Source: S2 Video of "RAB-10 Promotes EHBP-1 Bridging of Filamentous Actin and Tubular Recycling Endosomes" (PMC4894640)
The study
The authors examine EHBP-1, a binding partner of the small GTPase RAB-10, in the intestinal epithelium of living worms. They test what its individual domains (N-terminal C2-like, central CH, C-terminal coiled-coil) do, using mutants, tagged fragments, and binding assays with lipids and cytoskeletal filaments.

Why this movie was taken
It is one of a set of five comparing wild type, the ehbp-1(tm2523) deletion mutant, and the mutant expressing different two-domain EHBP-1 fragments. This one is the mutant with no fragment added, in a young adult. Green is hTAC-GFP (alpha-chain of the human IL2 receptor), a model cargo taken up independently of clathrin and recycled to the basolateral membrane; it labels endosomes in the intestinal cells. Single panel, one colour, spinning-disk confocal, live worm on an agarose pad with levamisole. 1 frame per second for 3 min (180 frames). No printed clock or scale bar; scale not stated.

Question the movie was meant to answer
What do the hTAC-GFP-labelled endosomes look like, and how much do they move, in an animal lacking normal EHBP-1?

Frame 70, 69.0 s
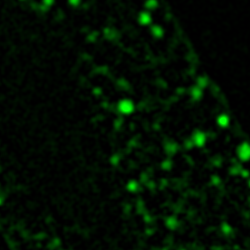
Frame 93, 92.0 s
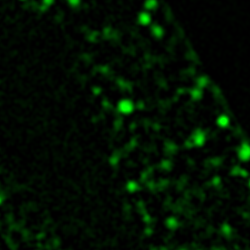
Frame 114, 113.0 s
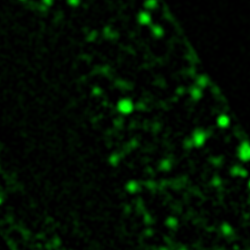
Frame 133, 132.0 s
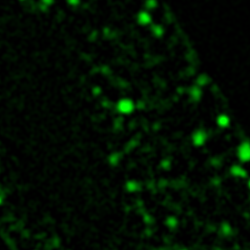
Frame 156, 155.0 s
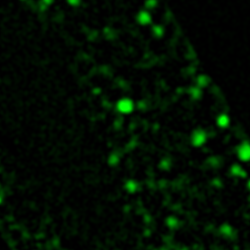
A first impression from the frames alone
Three long-stable dim endosomes vanish one after another within 30 s, in order from deep to basal. Seen: the three endosomes hold position and signal for about 100 s or more, then are lost at 98-99 s, 111-112 s and 126-128 s. The losses fall in one 30 s window, in neighbouring places, in spatial order and about 13-15 s apart. No comparable abrupt loss is seen before 98 s or after 128 s, and no endosome appears as abruptly. Inference: independent random events would not be expected to cluster this way, although three events are few. A shared cause is possible, such as a local signal, a passing out-of-plane structure (tubule, organelle or cytoskeletal rearrangement), or light-induced rupture once a dose threshold is reached. Neighbours keep their brightness, so a shift of the whole focal plane does not explain it.

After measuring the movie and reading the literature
Still gut endosomes vanish abruptly; none appear
In one worm gut filmed for three minutes, three dim compartments that had sat still each vanished within about one second, about five fainter structures also dropped out between about 60 and 108 seconds, and no structure appeared as abruptly, but the losses did not run in order across the cell.

Recycling endosomes in worm gut cells need EHBP-1 to form tubules and move. The authors describe those in the mutant as almost completely static. The first reader saw three of them vanish in order from deep to basal.

The order does not survive. Lowering the detection threshold reveals about five fainter losses, the first near 60 s. One occurs in the same frame as the first of the three, 48 pixels away, and another, nearer the basal edge, precedes the second. Across the eight, timing is unrelated to depth.

The three losses themselves are real. Each punctum stayed within half a pixel, then fell to about a quarter of its signal between two frames. Drift, duplicated frames, bleaching and a shift of the whole plane do not explain this. The five fainter ones are less certain, and one is at the image edge. Counting all, there are eight near-complete losses and no near-complete gains (P=0.008). They cluster in time and space at about P=0.01 each, and fall later higher in the frame (P=0.017), but the thresholds and tests were chosen after looking.

Two other static movies show no such loss inside the cells. The strict detector recovers 59 of 60 losses implanted there, though faint ones were not tested. The two mobile movies show isolated sudden losses, but with many gains. There is no second movie of the bare mutant.

What the losses are remains untested. No neighbour gained the signal. The second left a modest surround gain and the third a weak haze; the first left neither clearly. The one-way bias favours dispersal, by fusion or breakdown, over departure from the focal plane, but z-stacks are needed. The nearest paper I opened describes blue light making gut granules dissipate one by one after a delay; it reports a flash first, and none in five adults. No significant flash is seen here, although one second between frames could hide it. A granule-marker channel and varied light dose would test this; neither exists here.

The source paper's figures of this experiment (Fig 6, S2, S6) and related mutant images (S1, S8) do not show single-endosome loss, and the text passages searched do not mention it.

What is left as new is narrow: in one mutant animal, three clear and about five faint static hTAC-GFP structures vanished, one way, with no detected flash. Movement counts would miss this. A wave or ordered sequence is not supported, and a shared trigger is possible but unproven.

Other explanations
1. hTAC endosomes fuse with plasma membrane or network, or break up (about 35%). For: recycled membrane cargo; E2 and E3 hints. Against: no neighbour gained the signal; E1 leaves nothing.
2. Light-triggered dissipation of autofluorescent gut granules or similar organelles (about 25%). For: one-way losses, delayed onset, individual susceptibility, as in PMC12610399. Against: no significant pre-loss brightening (E1 1.4 sd, others less), 0 of 5 adults responded there, E2 irregular, 0 of 2 static controls. A flash between exposures could be missed. Needs a DAPI channel and dose series; neither exists.
3. Independent departure from the optical section, such as release from a tether (about 25%). For: instant loss, little residue; occurs in mobile movies. Against: 0 near-complete gains, no precursor motion. Needs z-stacks.
4. Ordered sequence or passing structure (about 5%). Against: same-frame losses 48 px apart, no depth order, path puncta spared, no travelling feature. The trend with image y (P=0.017) is in its favour.
5. Whole-plane focus shift, drift, bleaching or splice (<5%): no common step. A small local tissue shift in z is not fully excluded for the faint losses.
A shared trigger or susceptible period without order cuts across 1-3: about 40%, up from my first estimate because of the time and space clustering of 8.

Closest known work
Nearest opened, PMC12610399 (parts): gut granules in nematode intestine dissipate one by one under blue light. Same: tissue, blue excitation, levamisole, sudden single-organelle loss after a delay. Differs: brightening and a spreading cloud first; 0 of 5 adults; no hTAC-GFP.
PMC7239482 (parts): hTAC-GFP tubule budding, fission and fusion in wild type and sid-3 intestine. Differs: moving tubules, not abrupt loss of static puncta.
PMC10161044 (not opened, abstract opening): early-endosome exocytosis after membrane injury, endothelial cells.
PMC3720247 (not opened): necrotic fluorescence wave between intestinal cells; much larger scale.
Left as new: abrupt one-way loss of static hTAC-GFP puncta, without a detected flash, in an adult ehbp-1 mutant, n = 1 animal.

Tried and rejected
Ordered deep-to-basal sequence: rejected by extra losses. 'No loss before 98 s': rejected for fainter structures, about 60-92 s. Drift, splice, bleaching, whole-plane focus: rejected. Merger with neighbours: no gain. Redistribution into the y=184 row: no step. Flash before loss: not significant. Cloud after loss: none for E1 and E2 in the first frame, weak for E3. My earlier reading that the strict detector's three events were the whole set: withdrawn. Searches for abrupt endosome loss in ehbp-1 or rab-10 mutants and for tether recoil gave no match.

